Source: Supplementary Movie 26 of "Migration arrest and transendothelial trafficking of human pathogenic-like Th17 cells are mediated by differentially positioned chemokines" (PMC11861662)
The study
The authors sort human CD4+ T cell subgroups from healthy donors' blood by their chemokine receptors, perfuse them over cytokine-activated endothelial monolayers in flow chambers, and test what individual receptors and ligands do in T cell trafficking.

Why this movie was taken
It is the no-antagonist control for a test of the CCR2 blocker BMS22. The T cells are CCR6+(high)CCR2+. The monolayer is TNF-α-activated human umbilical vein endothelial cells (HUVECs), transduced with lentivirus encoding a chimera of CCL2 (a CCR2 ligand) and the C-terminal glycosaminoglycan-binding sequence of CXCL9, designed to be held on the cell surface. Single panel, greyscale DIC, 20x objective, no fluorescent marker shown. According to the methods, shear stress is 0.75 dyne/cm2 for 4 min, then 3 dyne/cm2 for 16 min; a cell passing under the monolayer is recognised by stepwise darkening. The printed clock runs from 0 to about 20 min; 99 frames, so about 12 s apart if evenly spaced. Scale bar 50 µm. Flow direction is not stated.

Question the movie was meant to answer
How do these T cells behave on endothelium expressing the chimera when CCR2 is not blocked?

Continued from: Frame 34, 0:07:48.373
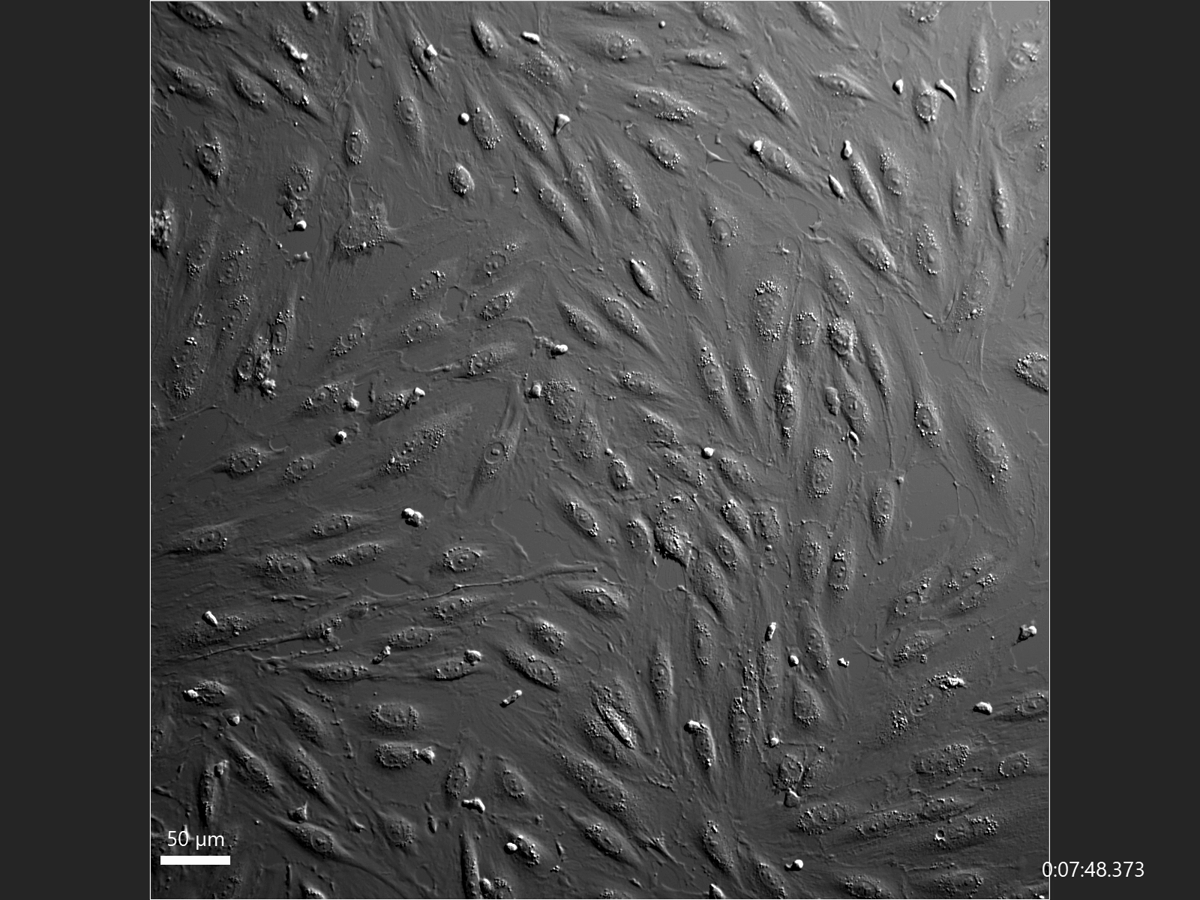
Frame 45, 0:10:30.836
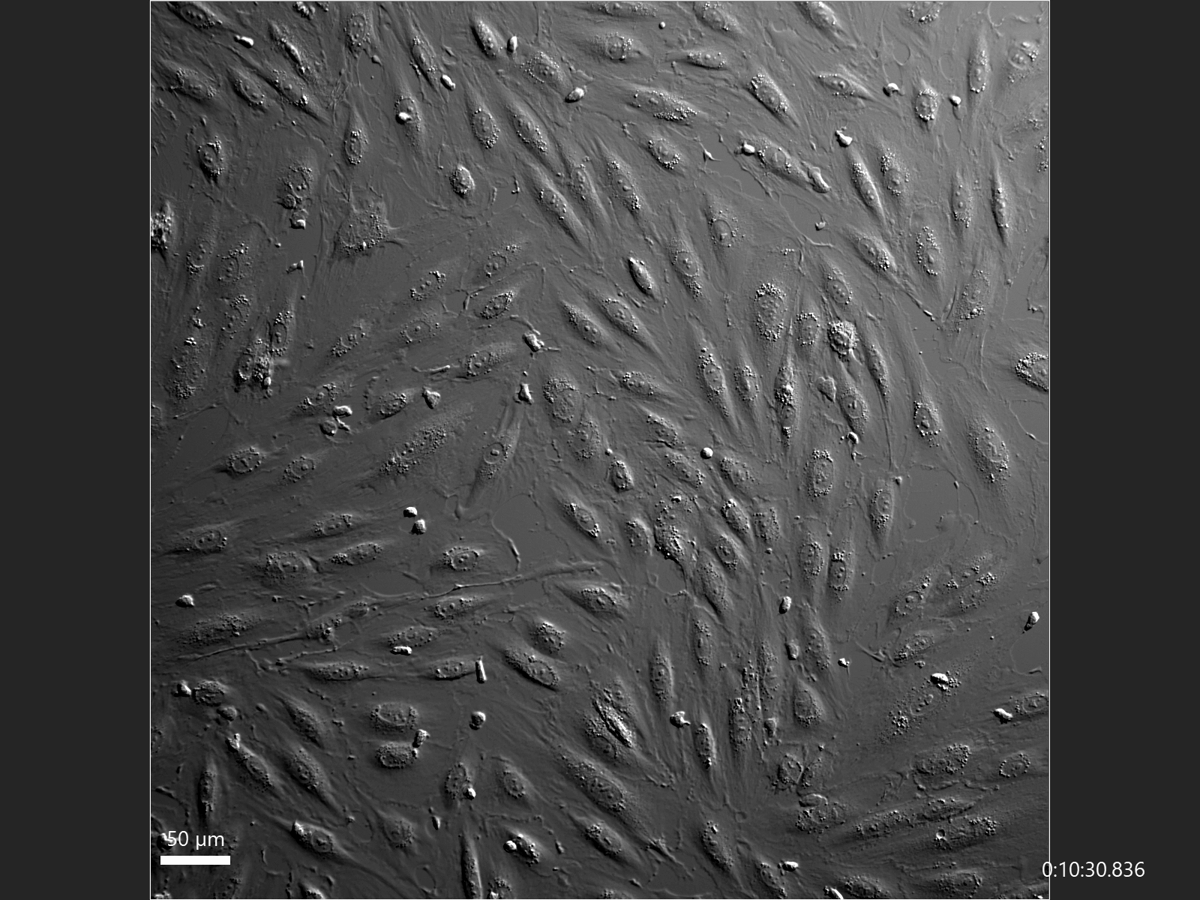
Crawling now dominates on top of the endothelium, and more T cells are probably going under. One rod-shaped cell travels nearly 30 µm in 2 min 42 s, about 10 µm/min, shortening to a lobed shape; others cover about 20 µm, faster than before, in several directions. Probably actin at the front and integrin release at the rear sustain this search. Another T cell stays at a HUVEC's end and stretches across it into a rod, so polarity and travel remain separable.

The best new entry candidates lose relief while their neighbours stay bright. An elongated cell reaches a HUVEC tip and becomes a dull oval against it; a small bright cell beside another HUVEC turns into a broader, duller oval from about 9:00. Two nearby cells flatten into lobed, thin shapes, perhaps partly entering. The earlier smooth oval remains dull and shifts several micrometres, fitting a living T cell beneath the sheet.

Unblocked CCR2 is compatible with this progress, but only the BMS22 comparison can test its contribution.

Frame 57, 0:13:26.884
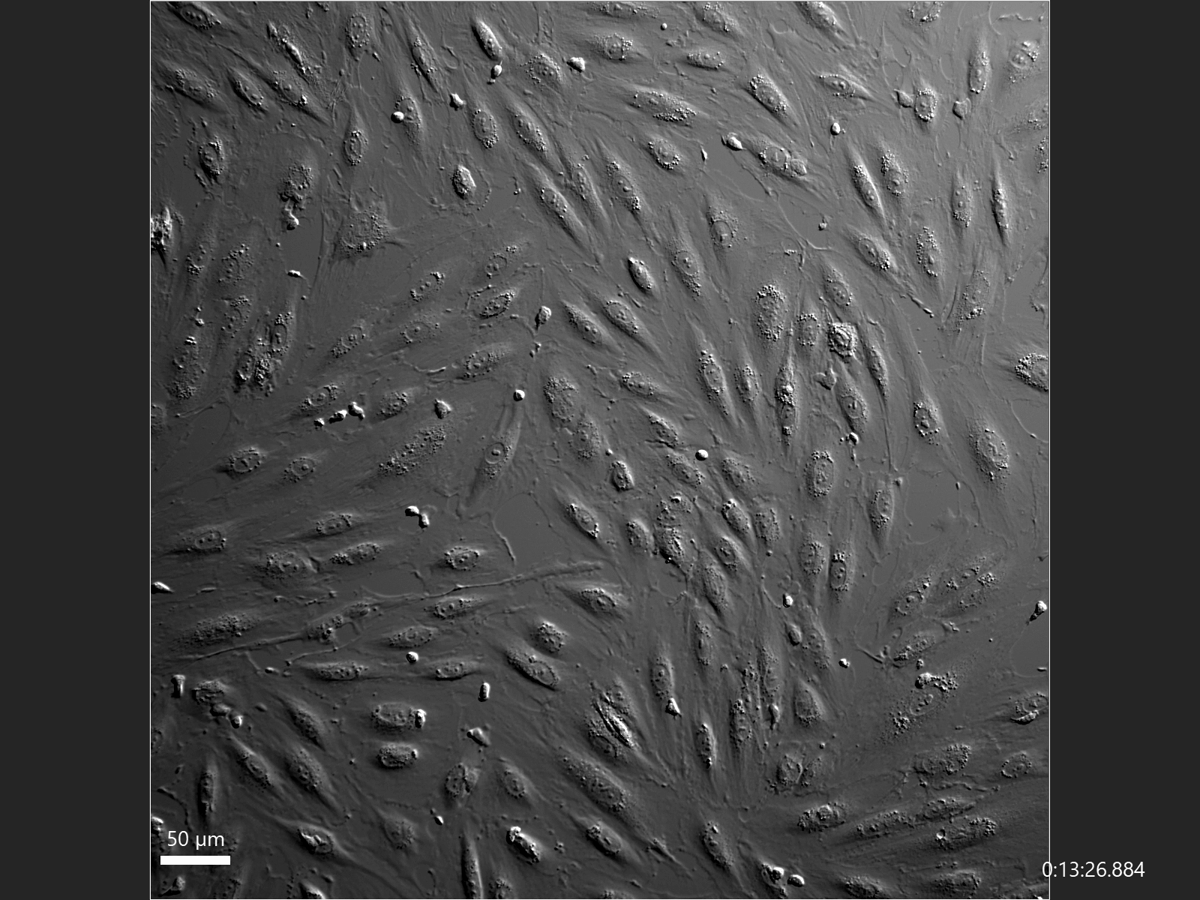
More T cells are probably slipping under the endothelium, front first, while others keep searching on top. Two bright cells flanking one HUVEC each push out a thin dull lobe while a bright cap shrinks behind it, and both are dull ovals by 13:27; a round T cell beside another HUVEC does the same between 10:31 and 12:43. A cell pushing its front beneath the sheet and pulling its rear after it should look like this. Two older dull ovals now overlap HUVEC bodies, one sliding in among the HUVEC's granules, so they probably crawl beneath the sheet.

Above it, several T cells move about 15–20 µm in 2 min 56 s in different directions. One stretches out, then compacts, leaving small bodies behind it, probably membrane shed by a slowly releasing rear. A flattened cluster rearranges into a bright chain, so its thin shapes do not show lasting entry. Adhesion can still fail: one polarised, crawling rod is gone within 15 s of 10:31.

The HUVECs change too. Smooth, bare-looking spaces between them widen behind retreating margins, two of them to roughly 200 and 340 µm², perhaps giving T cells openings they need not breach.

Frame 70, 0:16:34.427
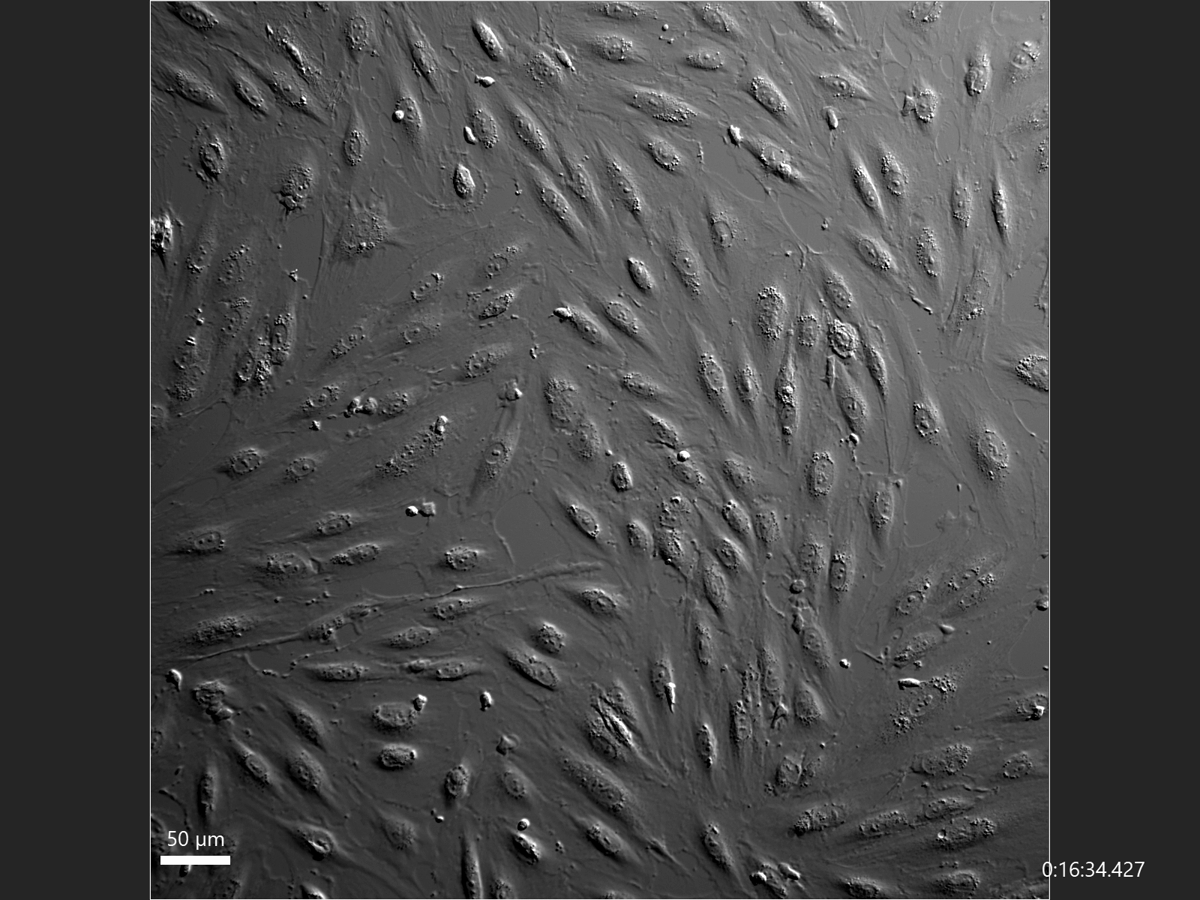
More T cells are now probably passing under the endothelium, at very different speeds. One T cell, bright on top until 13:56, turns dull within about 45 s, front first. A round T cell at a HUVEC's tip is slower: thin dull lobes spread from it from about 14:40 and are obvious by 15:38, yet its cap is still almost fully bright at 16:34, probably because most of its rear is still above. Another, wedged between two HUVEC ends, becomes lobed, dims and almost merges with them, fitting passage at a border. The T cell touching the round body from time zero broadens and is dull by 14:54; that body has never spread or crawled, so its steady brightness is a poor comparison.

The dull oval that slid in among a HUVEC's granules crosses that cell's body and reaches its far end by 16:34, with granules lying across it. This is the best sign so far that a dull T cell lies below the HUVEC.

One T cell dulls, brightens as it elongates, then dulls again, so brief darkening alone is not entry; it may be a failed attempt or flattening. Others, still bright, keep crawling.

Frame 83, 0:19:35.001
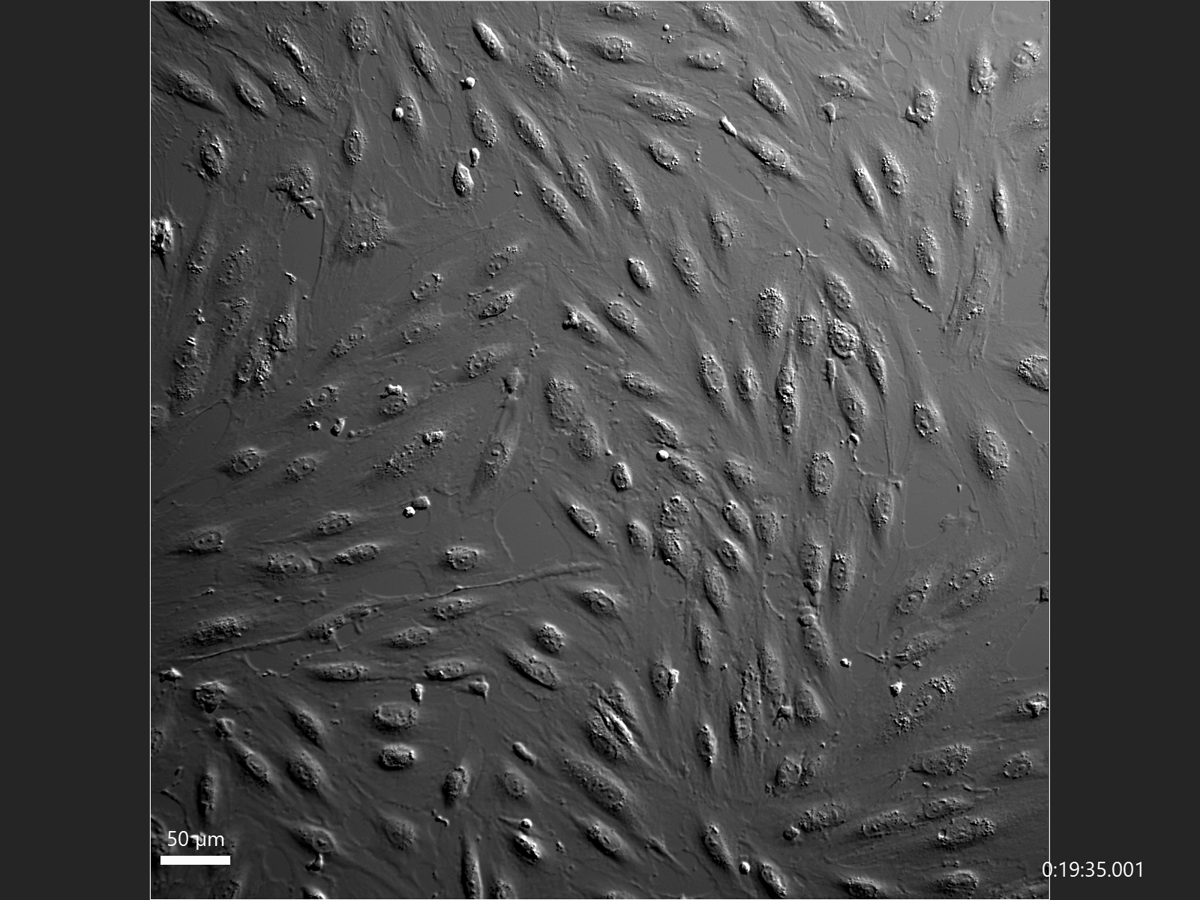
The T cells are completing entry at different times, and near the end of the nominal high-shear phase the population is still split between cells above and cells probably below. The T cell at a HUVEC tip keeps about three quarters of its cap's brightness until 18:40 and loses it only by 19:21, as expected if its rear is drawn slowly under the sheet; counted from its first dull lobes, the crossing takes over four minutes. Another crawls to the end of a HUVEC, extends a dull lobe from about 17:02, then shrinks its bright rear and is a duller triangle by 19:07, probably starting entry at a border. The T cell that crossed a HUVEC's body comes out at the far end with a little more relief, as if leaving the thick part of that cell.

Dulling can reverse: the T cell that had dulled twice draws out into a brighter rod by 19:35, so it had probably flattened or probed rather than entered for good. A cluster breaks up as two T cells travel roughly 20 µm in opposite directions. Many established T cells remain attached, probably through renewed integrin bonds. The outcome is compatible with CCR2 sensing tethered chimera, but CCR6 could contribute and this control alone cannot separate them.

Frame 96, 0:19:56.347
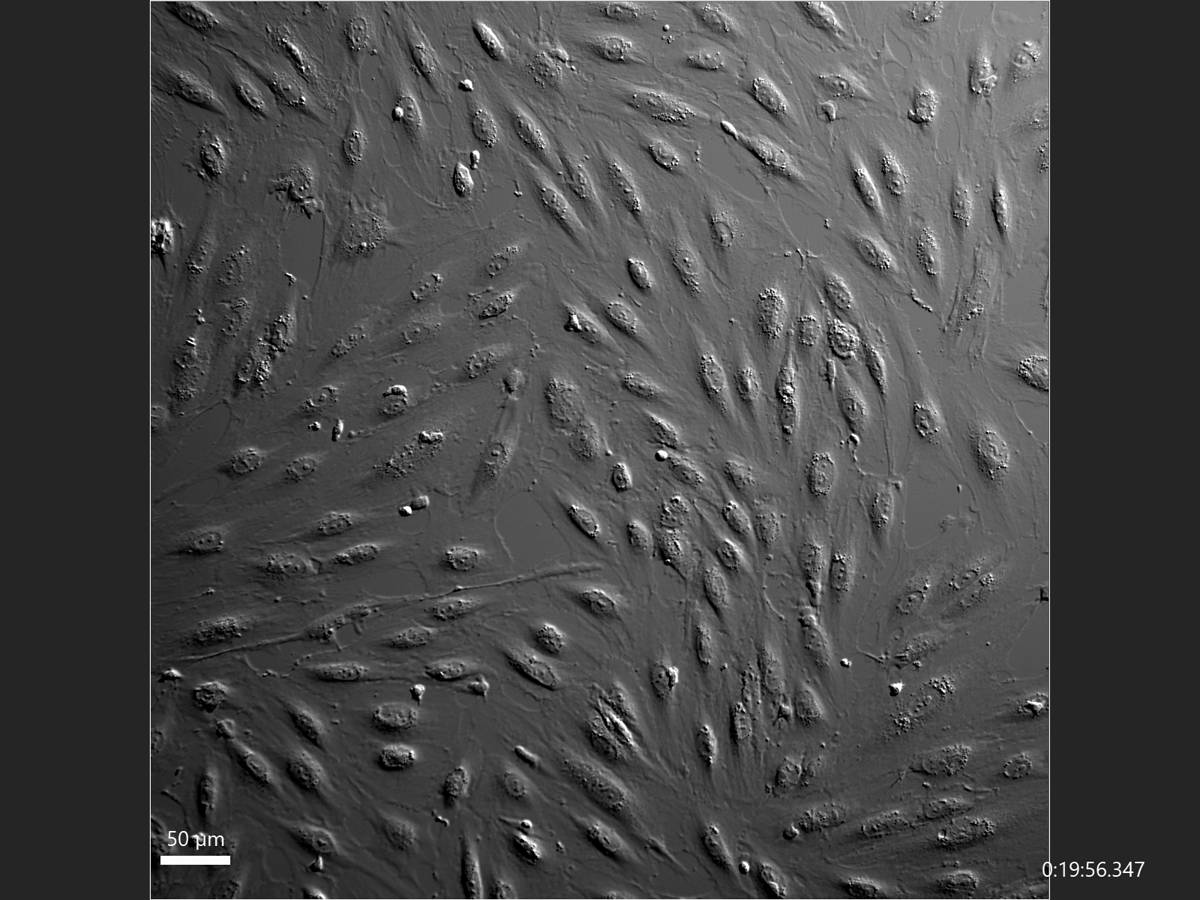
The T cells hold their positions in the last 21 seconds of nominal high shear, and this interval adds no clear new entry, loss or capture. That is expected: at the crawling speeds seen earlier, a T cell would cover only a few micrometres in this time.

Small movements show that cells on top are still active. A small round cell shifts about 2–3 µm, and one lobed cell beside a HUVEC draws out into a narrow rod. A bright rod-shaped cell also moves a few micrometres and looks somewhat duller, too brief a change to call entry. The T cell touching the round body from time zero stays dull. The dull triangle at a HUVEC's end also persists, which supports entry there but does not complete it.

The movie therefore ends with arrested, crawling and probably transmigrated T cells side by side. Unblocked CCR2 permits that outcome; whether it drives it depends on the BMS22 comparison.

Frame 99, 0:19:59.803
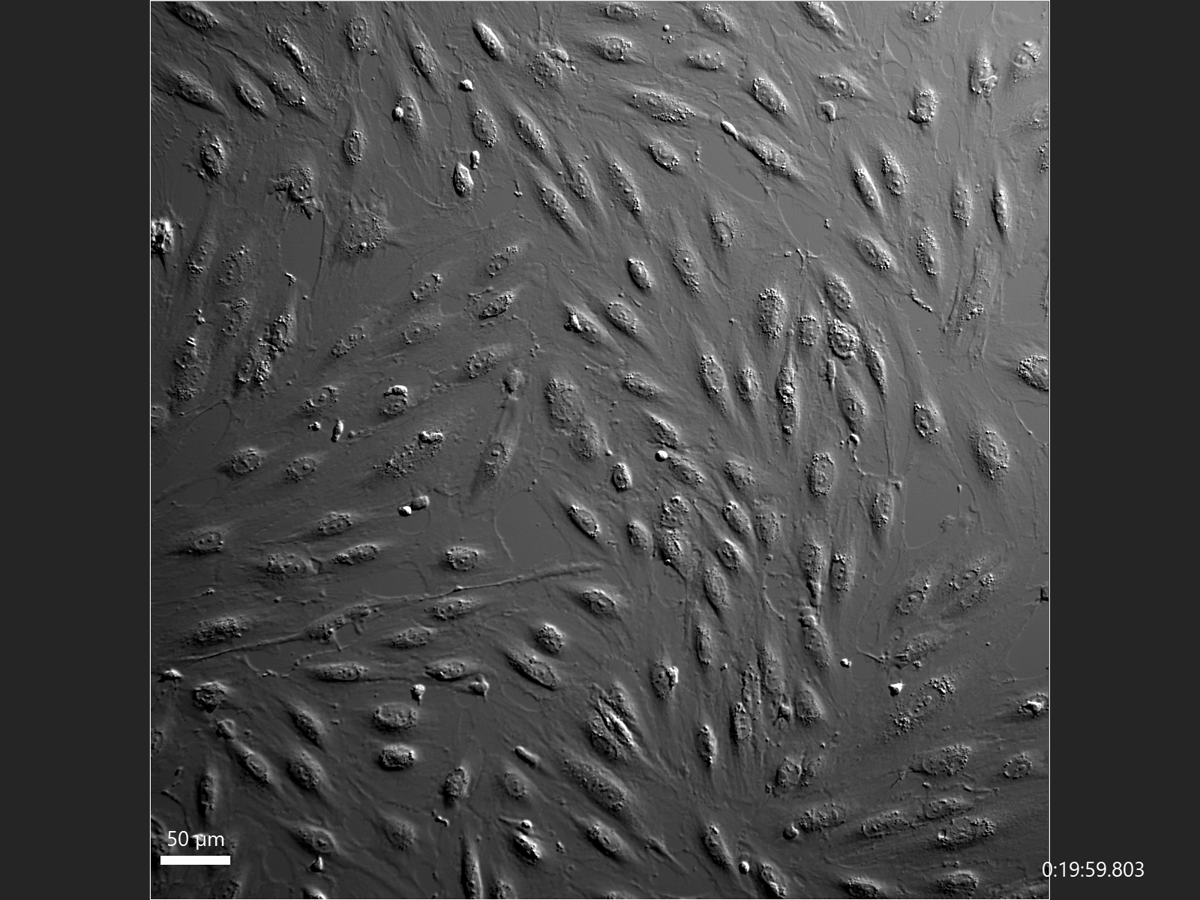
The T cells show no visible change in these last 3.5 seconds, which is too short for their slow behaviours to register. At the 5–10 µm/min seen earlier, a crawling cell would advance only about 0.3–0.6 µm, so stillness here does not mean that the search has stopped. It does show that the bonds hold: every established T cell I can follow keeps its place under the nominal high shear, and none is lost.

The mixed outcome also stands. The dull triangle at a HUVEC's end and the dull T cell beside the round body from time zero both persist while other T cells stay bright, so these contrasts are not momentary flicker, although flattening on top remains possible. I see no new cell landing, but so short a sample says little about recruitment. The control therefore closes with CCR2 unblocked and T cells both above and probably below the endothelium; what CCR2 contributes still rests on the BMS22 comparison.

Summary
TNF-α-activated HUVECs capture T cells from flow, and the captured cells arrest, polarise, crawl and probably pass beneath the sheet. Selectins, integrins and chemokine receptors are known to drive these steps, but none is visible here. T cells were sparse or absent at 0:00 and clearly arrested by 0:44–1:28; by 2:56 many were rods, lobed or Y-shaped. Dulling began at about 3:10–3:40; one of the first two cells recovered its relief, the other stayed dull. Most arrested cells held through the nominal shear step at 4:00, and new capture then became rare. Crawling in differing directions dominated from about 7:48, at roughly 5–10 µm/min. At least a dozen T cells had dulled lastingly by 19:35, usually front first and often at HUVEC ends. Bright bodies fell from about 46 at 7:48 to about 35 near the end, an automatic count that includes some HUVEC granules. Most of the bright cells whose loss I could follow dulled or left the field; one crawling cell detached abruptly just after 10:31.

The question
Partly answered. With CCR2 unblocked, these T cells arrest, resist shear, polarise, crawl and probably transmigrate in part, leaving a mixed population at 19:59. Arrest and shape change are clear by 2:56, and sustained crawling by 7:48. Entry is less certain. The best case is a dull oval that slid in among a HUVEC's granules from about 11:15, crossed that cell's body and came out at its far end by 19:35. DIC dulling cannot fully exclude flattening on top, and I did not count fractions. The movie cannot show that the chimera or CCR2 causes any step, because CCR6 and other receptors could act. In the paper's companion BMS22 movie some T cells dull in the same way, so dulling does not strictly need unblocked CCR2; the answer lies in scored fractions over repeats, and in endothelium lacking the chimera.

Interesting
First, crossing times differ widely. One T cell dulled within about 45 s around 14:20, while another at a HUVEC tip took over four minutes, from its first dull lobes near 14:40 to loss of its bright cap by 19:21. Both had waited on top for many minutes, so finding a route and pulling the rear through may each limit entry. I am fairly sure of the timing and less sure of the cause. Tracking membrane-labelled T cells in 3D over VE-cadherin-labelled HUVECs would measure waiting and crossing separately.

Second, one T cell dulled, brightened while elongating, dulled again by 16:34, then became a brighter rod by 19:35. This could be repeated probing, flattening on top, or a shape change beneath the sheet. I have low confidence; fast confocal z-stacks would show whether its front goes under and withdraws.

Third, HUVEC margins retract. At steady focus, three smooth spaces grew between about 4:50 and 19:35: one from about 240 to 880 µm², two from almost nothing to roughly 360 and 500 µm². I am fairly confident of the widening, but not that the spaces are bare or that T cells cause or use them. VE-cadherin and matrix labelling, with and without T cells, would test this.

